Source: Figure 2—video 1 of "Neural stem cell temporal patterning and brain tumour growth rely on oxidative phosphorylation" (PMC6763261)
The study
The authors knock down subunits of the mitochondrial respiratory chain in neural stem cells (NSCs) and brain tumours of Drosophila larvae, and examine what oxidative phosphorylation does in them.

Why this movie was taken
To follow NSCs live in the ventral nerve cord of early third-instar larvae (48 h after larval hatching, 29°C). Brains were dissected and imaged in culture medium at room temperature by confocal microscopy. Left: control, two copies of UAS-mCD8-GFP. Right: complex I RNAi, one copy of UAS-mCD8-GFP plus UAS-ND75-TRIP, which targets the subunit NDUFS1. Both are driven by the NSC driver Wor-GAL4. The GFP, shown in white, is membrane-targeted and outlines cells; its copy number differs between panels. Red arrows, added by the authors, mark mitoses of selected NSCs. Z-stacks were taken every 5 min for 3 h; whether single planes or projections are shown is not stated. The clock is in hours and minutes. Scale bars 20 µm.

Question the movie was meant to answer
Does NSC division over 3 h differ between control and complex I RNAi, and if so, how?

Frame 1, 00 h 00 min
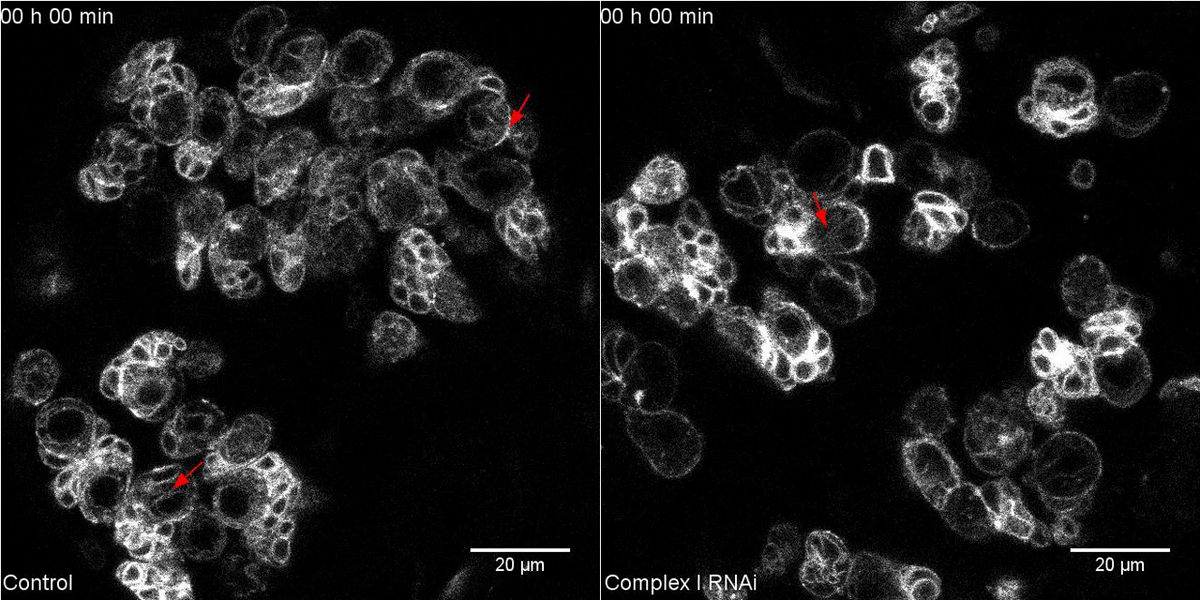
The neural stem cells (NSCs) of the ventral nerve cord sit among their recent offspring: mCD8-GFP outlines large, round NSCs and, pressed against many of them, clusters of small cells. These are probably ganglion mother cells (GMCs) and young neurons carrying inherited GFP. From other work, each larval NSC divides asymmetrically and repeatedly, renewing itself and budding off a small GMC that usually divides once more. To do so it must regrow between mitoses, replicate its DNA and build a spindle. Complex I supports this by oxidising NADH, regenerating NAD+ and helping power mitochondrial ATP synthesis. Knocking down NDUFS1 asks whether NSCs need that activity to keep cycling, and whether any delay lies between divisions or within mitosis.

Both genotypes still contain NSCs with attached progeny, so the knockdown has not abolished lineage production up to this age. Many control NSCs hold a dark, round nucleus that excludes GFP-labelled internal membranes, as expected in interphase. The arrowed lower control NSC instead has membranes around an elongated, lens-shaped clear zone, probably a spindle region; a second arrowed control NSC holds a small nucleus beside a small cell, as if just finishing. The arrowed knockdown NSC is round without a clear nuclear void, compatible with mitosis. A large, dim knockdown NSC, unarrowed, also has membrane lines flanking a clear zone, so knockdown NSCs too can reach the spindle stage. Division rates cannot yet be compared, and brightness is confounded by GFP copy number.

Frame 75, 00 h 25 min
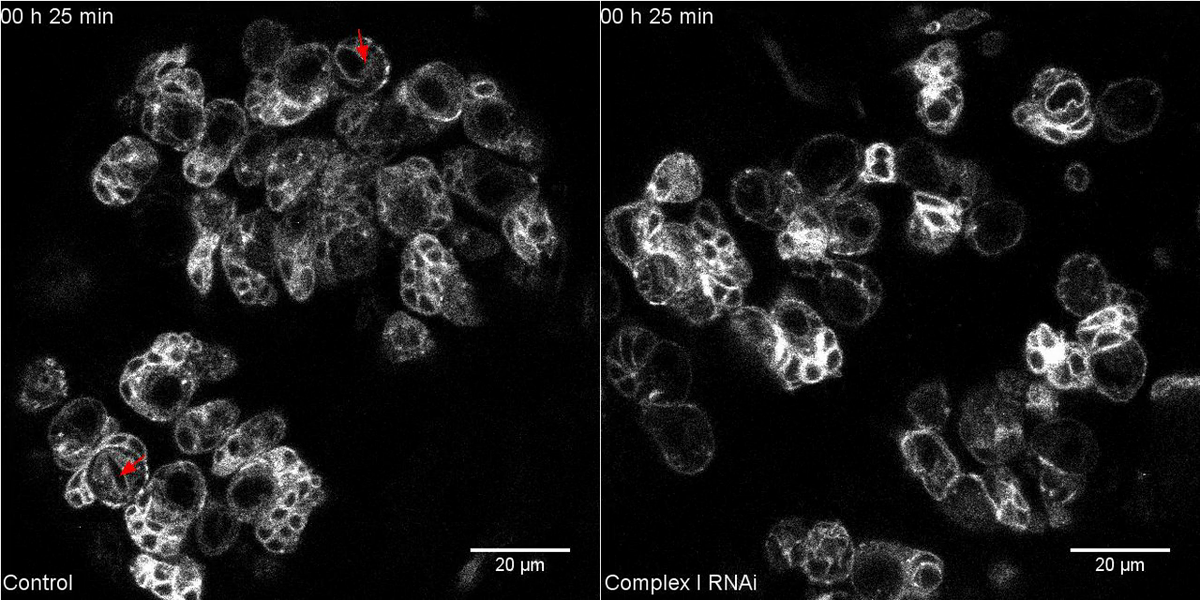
Control NSCs pass through mitosis quickly and asynchronously. The lower NSC arrowed at the start has lost its lens-shaped clear zone and again holds a large, round nucleus. A neighbour at the outer edge went from a round interphase nucleus to an angular, spindle-like figure by 5 min, was dispersed by 10 min, and its arrow was gone by 20 min. Two more control NSCs have just entered division, their round nuclei replaced within one 5-min interval by crumpled or lens-shaped zones bounded by membrane. In fly neuroblasts the nuclear envelope is known to persist through mitosis as such a boundary (PMC8491657).

In the knockdown, two NSCs leave mitosis. The arrowed one was evidently finishing division at the start: it rounded up by 5 min and rebuilt a clear nuclear void by about 20–25 min. The large, dim, unarrowed NSC kept its spindle-like zone at 5 min, was evenly cloudy by 10–15 min and showed a dark nucleus again by 25 min. Low complex I therefore did not block mitotic exit. A third knockdown NSC, beside very bright progeny, has just crumpled its round nuclear outline, probably in prophase, without an arrow. Arrows thus miss some knockdown divisions, and the two genotypes cannot yet be separated by rate.

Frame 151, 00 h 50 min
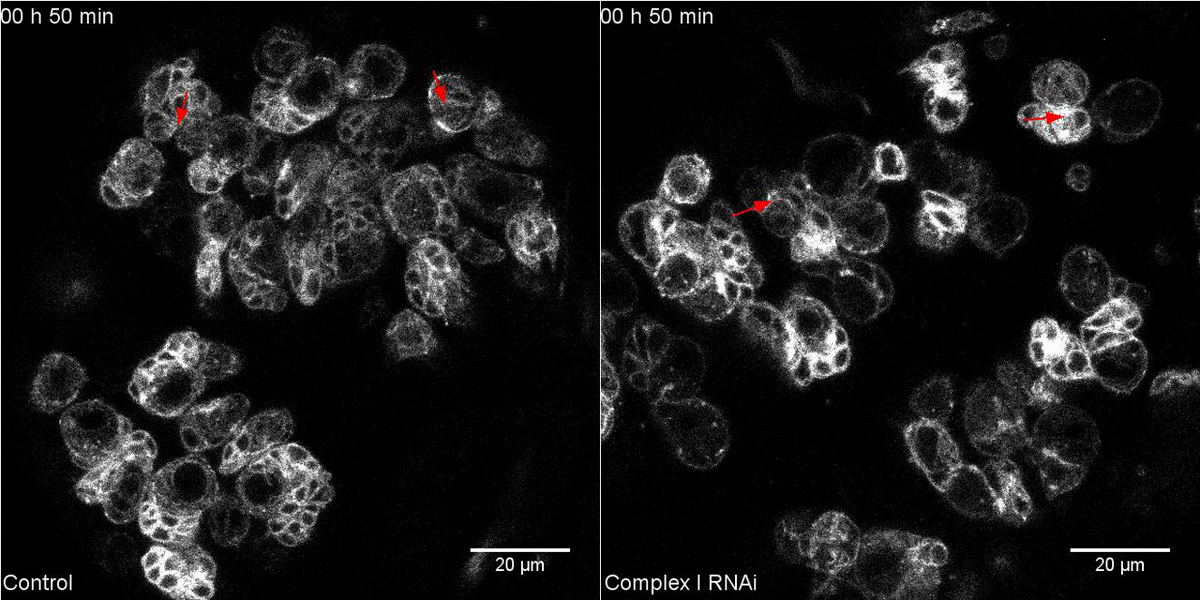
Knockdown NSCs are entering mitosis as well as completing it. The knockdown NSC with a crumpled nuclear boundary at 25 min formed a lens-shaped, membrane-bounded spindle zone at 30–40 min and was rounded beside its bright progeny by 45 min. A second elongated and pinched into two around 35–45 min. Apparent daughter sizes in this view cannot establish whether that division was asymmetric.

Control NSCs keep dividing asynchronously: the two arrowed at 25 min left mitosis by about 40 min, while two others followed, one passing from a folded nuclear outline at 35 min to a spindle figure at 40 min that is still not resolved at 50 min. From nuclear crumpling to the end of division, NSCs of both genotypes thus take roughly 10–20 min, with some controls already as slow as any knockdown cell, so complex I loss causes no obvious arrest, though 5-min sampling could miss modest slowing. Interphase length remains unresolved, because no NSC has yet been followed between two successive divisions.

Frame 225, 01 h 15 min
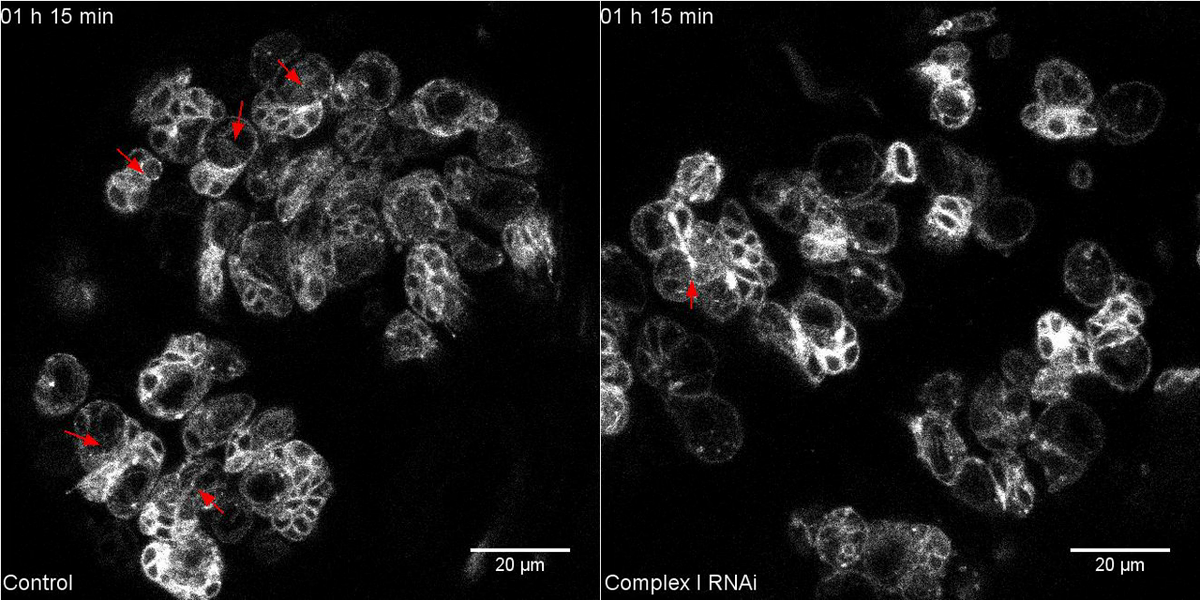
Control NSCs are now starting their second round: of five arrowed NSCs, two are clearly the same cells that divided in the first minutes, and a third probably is. The lower control NSC that held a spindle zone at the start kept a large, round nucleus from about 20 to 50 min, built a new lens-shaped zone by 1 h to 1 h 5 min and has dispersed it by 1 h 10 min. Its neighbour at the outer edge had spindle figures at 5 min and again at 1 h 5 min. One full cycle thus takes about 60–65 min in these cells, nearly all of it interphase. A first-time divider at the upper edge crumples its nucleus at 55 min to 1 h and leaves the spindle stage by 1 h 15 min.

In the knockdown, the one arrowed NSC loses its round nucleus at 1 h 5 min and becomes grainy, with a small clear area returning by 1 h 15 min. A bright, unarrowed neighbour swapped its round nucleus for a straight pair of membrane lines by 1 h and still holds them, possibly a spindle figure. The two knockdown NSCs that left mitosis at the start keep interphase-like interiors, so neither has matched the fastest control cycles. That is the first direct sign of a longer interphase, probably because impaired NADH oxidation or ATP supply slows growth or cell-cycle entry, though only a few cells can be followed.

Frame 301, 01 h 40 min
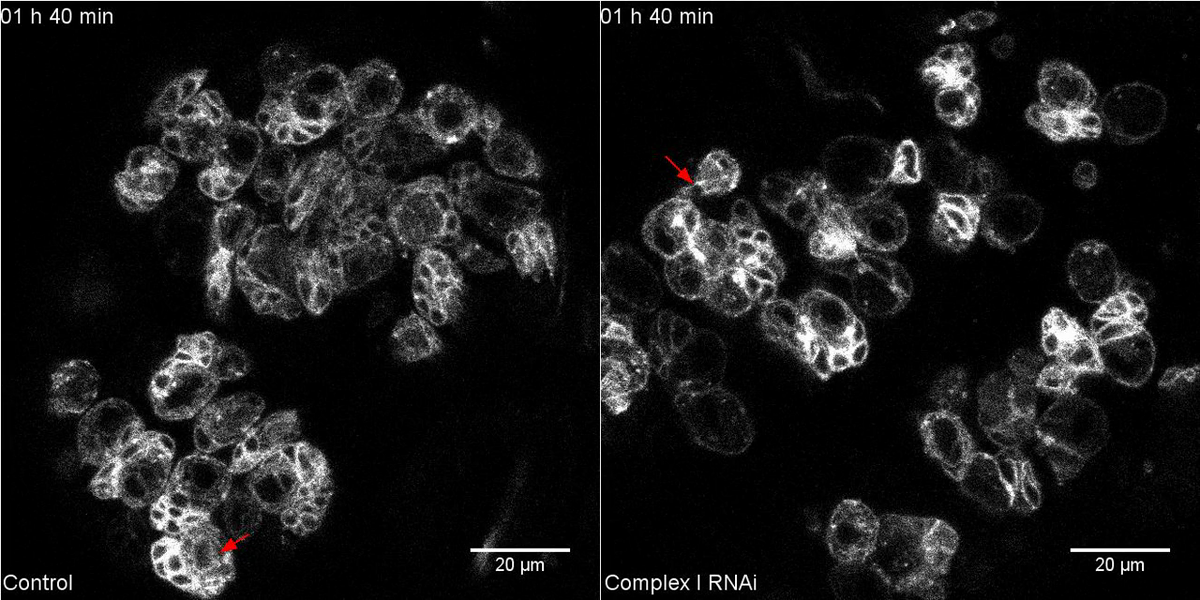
The burst of control divisions has ended, and those neural stem cells (NSCs) are returning to interphase. Four of the five arrows are gone by 1 h 25 min. The last, on the upper-edge NSC, goes after 1 h 30 min as a small dark nucleus appears from about 1 h 25 min and enlarges. In fly neuroblasts the nuclear envelope reseals at mitotic exit and the NSC nucleus then grows from a reservoir of membrane (PMC8491657), which fits this swelling. A single new control mitosis is arrowed at 1 h 40 min.

In the knockdown, the NSC arrowed at 1 h 15 min gains a partition by 1 h 20 min, loses its arrow after 1 h 25 min and shows one round nucleus by 1 h 40 min, an unremarkable division. The bright neighbour with paired membrane lines is now arrowed from 1 h 25 min. Its interior stays crossed by membranes through 1 h 35 min and is still grainy, without a clear nucleus, at 1 h 40 min. If those lines marked mitosis from the start, this NSC has spent about 40 min without finishing, against roughly 10–25 min in control. Slow spindle assembly or anaphase onset is possible; so is a folded nucleus in a long prophase. The one-to-one count now says little about rate.

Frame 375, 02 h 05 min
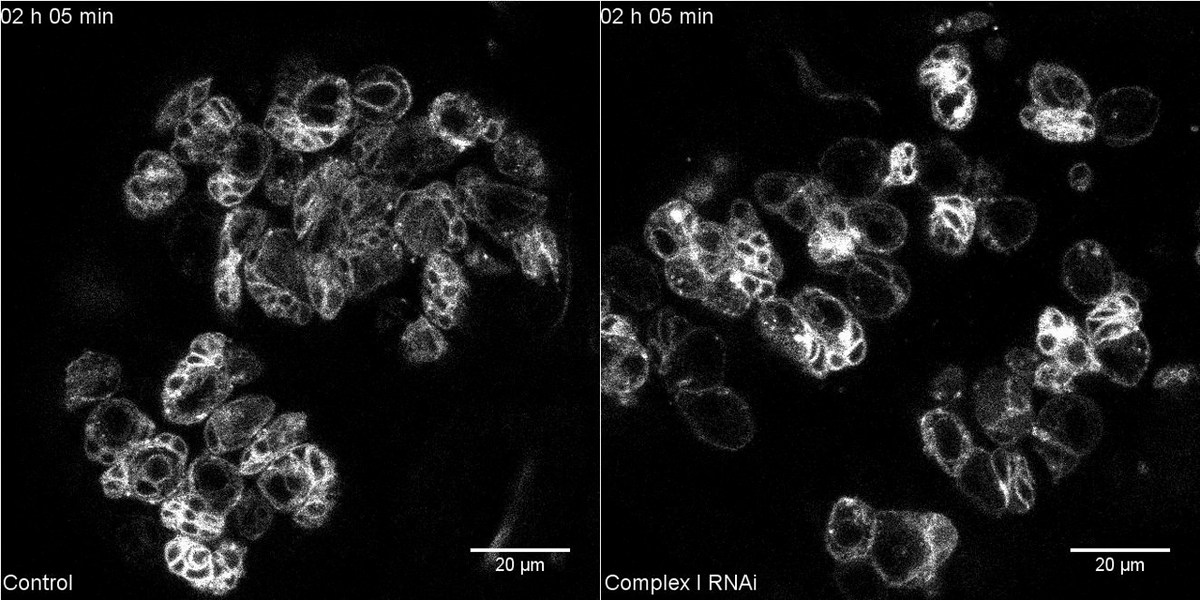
Another control neural stem cell (NSC) returns for a second mitosis, while no new knockdown division becomes clear. The control NSC arrowed at 1 h 40 min forms a clear, membrane-bounded spindle zone by about 1 h 50 min, disperses it by 1 h 55 min and has lost its arrow by 2 h. An upper-edge control NSC then enters, unarrowed: its round nucleus at 1 h 55 min crumples by 2 h and becomes a lens-shaped spindle zone by 2 h 05 min. This is the upper-edge NSC that divided at 25–35 min, so its cycle is about 95–100 min, longer than the 60–65 min of the earlier repeats. Another in the lower cluster, which also divided at 25–35 min, now has an angular nuclear outline, probably prophase.

In the knockdown, the slow NSC loses its arrow by 1 h 45 min and shows small nucleus-like rings, suggesting that it exited mitosis after a delay and was not arrested. It then shrinks from view, probably by leaving the focal plane, so its recovery cannot be followed. The two knockdown NSCs that left mitosis at the start still hold interphase nuclei about 2 h later. This favours a longer interphase, perhaps with some mitotic slowing.

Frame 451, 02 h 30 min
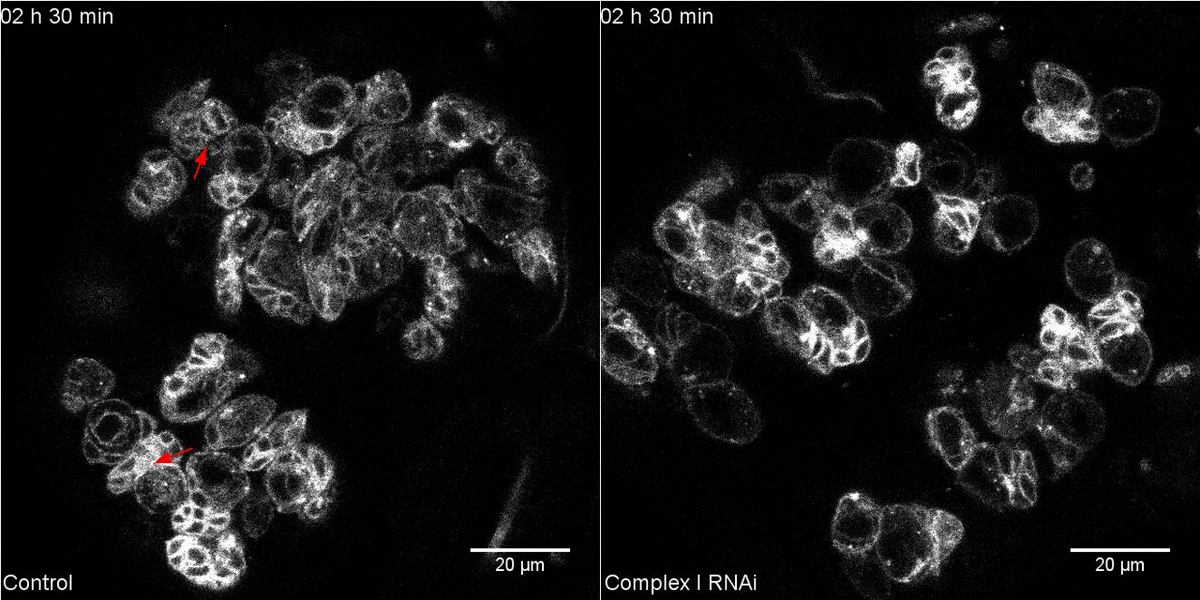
Control neural stem cells (NSCs) complete second mitoses, while a knockdown NSC only begins to prepare one. The upper-edge control NSC keeps its spindle zone through 2 h 10 min, disperses it by 2 h 15 min and loses its arrow by 2 h 25 min. In the lower cluster, the NSC with an angular nuclear outline from 2 h 05 min builds a membrane-wrapped zone and by 2 h 30 min is abruptly smaller and grainy beside bright progeny, consistent with cytokinesis. It last divided at 25–35 min, so its cycle is just under 2 h, and its mitosis, at about 25 min, is slow for a control. A third, arrowed from 2 h 25 min, probably also divides for the second time, about 100 min after its first. An outer neighbour, which has divided twice already, again has an angular nuclear contour, probably prophase.

No knockdown mitosis is arrowed. A dim knockdown NSC between bright progeny clusters does show a sharply outlined round nucleus by 2 h 25 min that turns angular by 2 h 30 min, probably prophase. A straight line across another is its boundary with an adjoining cell, present from the start. Most others keep round nuclei, strengthening the case for a longer interphase, probably through slower growth or cell-cycle entry.

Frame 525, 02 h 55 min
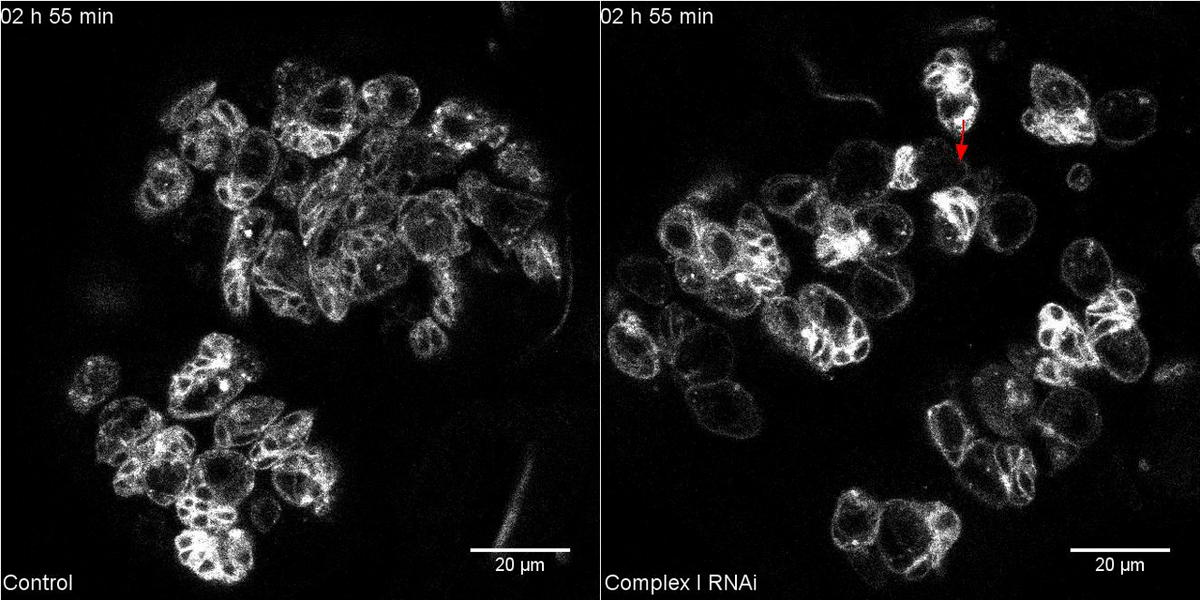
One control neural stem cell (NSC) completes its third division of the movie, while a knockdown NSC enters mitosis. The outer control NSC converts its angular nuclear outline into a membrane-bounded, lens-shaped spindle zone by 2 h 35 min, is dispersed by 2 h 40 min, a smaller rounded cell is distinct by 2 h 50 min, and the arrow is gone by 2 h 55 min. Its earlier spindle figures were at 5 min and 1 h 5 min, so its cycle lengthened from about 60 to about 90 min, perhaps because culture slows it. The NSC beside it, grainy after its own division, regains a dark nuclear void by 2 h 55 min, consistent with nuclear resealing and growth.

In the knockdown, the dim NSC between bright progeny clusters is arrowed from 2 h 40 min. Its faint membranes still reveal the stages: the angular nucleus of 2 h 30 min becomes a tapered, lens-shaped zone by 2 h 35–40 min, disperses by 2 h 45 min and leaves a new boundary beside a small cell by 2 h 50–55 min. That is about 20–25 min, within the control range, so complex I-depleted NSCs that do enter mitosis can complete it at near-normal speed. Over the movie control divisions remain more frequent, favouring a longer interphase.

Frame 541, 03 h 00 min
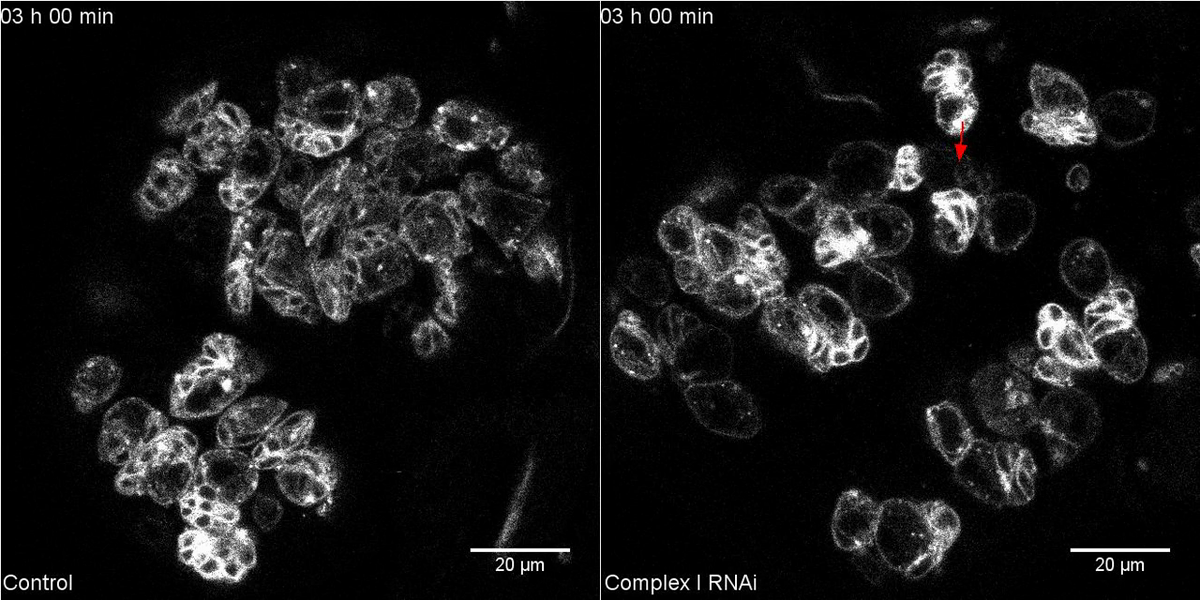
Little changes in this last step. The control neural stem cells (NSCs) that recently divided remain in interphase or are rebuilding nuclei, one still holding its dark nuclear void beside bright progeny, and no new control mitosis is arrowed. The dim knockdown NSC is still arrowed, but it is past its spindle stage, with a grainy interior and a boundary beside a small cell, so it is near the end of an ordinary division.

Over 3 h, at least four control NSCs divided twice or more, at intervals of about 60 to 115 min, and two others probably did. No complex I-depleted NSC was seen to divide twice: two that left mitosis at the start stayed in interphase for the remaining 2 h 45 min or more, and two that divided at about 40–45 min had not returned more than 2 h later. Few mitotic cells without arrest, and long gaps between divisions, point mainly to a longer interphase, probably because reduced NADH oxidation or ATP supply slows growth or cell-cycle entry. Some control NSCs also went 2 to 3 h without dividing, so the populations overlap. A membrane marker cannot separate G1, S and G2, and with one field per genotype the size of the delay remains uncertain.

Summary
Larval neural stem cells (NSCs) alternate growth and DNA replication in interphase with mitoses that, from other work, renew the NSC and bud off a ganglion mother cell. mCD8-GFP outlines NSCs and their attached progeny. In dividing cells it also shows the round nucleus giving way to a lens-shaped, membrane-bounded spindle zone, which disperses before a nucleus swells again.

Control NSCs repeated this sequence asynchronously, taking roughly 10–25 min from nuclear crumpling to the end of division. Several came round again: one divided three times (spindle figures at 5 min, 1 h 5 min and 2 h 35 min), three more clearly divided twice and two others probably did, at intervals of about 60 to 115 min.

Complex I-depleted NSCs also divided: two were leaving mitosis at the start, two divided at about 35–45 min, two more between 1 h and 1 h 45 min, and one between 2 h 30 min and the end. None was seen to divide twice. Reduced NADH oxidation or ATP supply probably slows their growth or cell-cycle progression, but the movie measures none of these.

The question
Yes, division differs: complex I-depleted NSCs divide less often, because they stay longer between divisions. Eighteen control mitoses are arrowed against six in the knockdown, plus at least one unarrowed knockdown mitosis; these counts are not normalised to NSC number or free of arrow selection.

Following single cells is stronger evidence. Control NSCs returned to mitosis after about 60–115 min, whereas two knockdown NSCs stayed in interphase for at least 2 h 45 min after dividing and two others for more than 2 h. Most knockdown mitoses lasted about as long as control ones, so a longer interphase is the best reading. Caveats remain: some control NSCs also went 2–3 h without dividing, and control divisions fell from thirteen arrowed in the first 90 min to five in the second, so culture may slow both genotypes. The movie cannot identify the slowed phase, give a knockdown cycle length or exclude mild mitotic delay.

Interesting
1. Several large, dim knockdown cells stay undivided from 0 to 3 h. They could be NSCs with very long cycles, or stalled or quiescent. Similar large, dim cells did divide once, which favours long cycles. Confidence is moderate, since some control NSCs also stay undivided and 5-min sampling in one view could miss divisions. Track whole volumes for longer with FUCCI, Deadpan and EdU, which would also locate the delay in G1, S or G2.

2. One knockdown NSC held a spindle-like pair of membrane lines from about 1 h to 1 h 35 min and lost its arrow only by 1 h 45 min, roughly twice a typical mitosis. Spindle assembly or anaphase onset may sometimes need complex I, or its nucleus was merely folded in a long prophase. Confidence is low, from one cell. Time nuclear envelope changes to anaphase with histone-RFP and tubulin-GFP at 30-s intervals, with an AOX or Ndi1 rescue.

3. Knockdown NSCs look dimmer relative to their progeny than control NSCs do: in a small sample the NSC outline had about a quarter of the brightness of nearby progeny, against nearly half in control. Slower division could leave progeny longer to accumulate GFP, or membrane supply or driver activity could be lower in the NSC. Confidence is low because GFP copy number differs and the brightest progeny saturate. Repeat with matched transgene copies and gain, and a separate endomembrane marker.

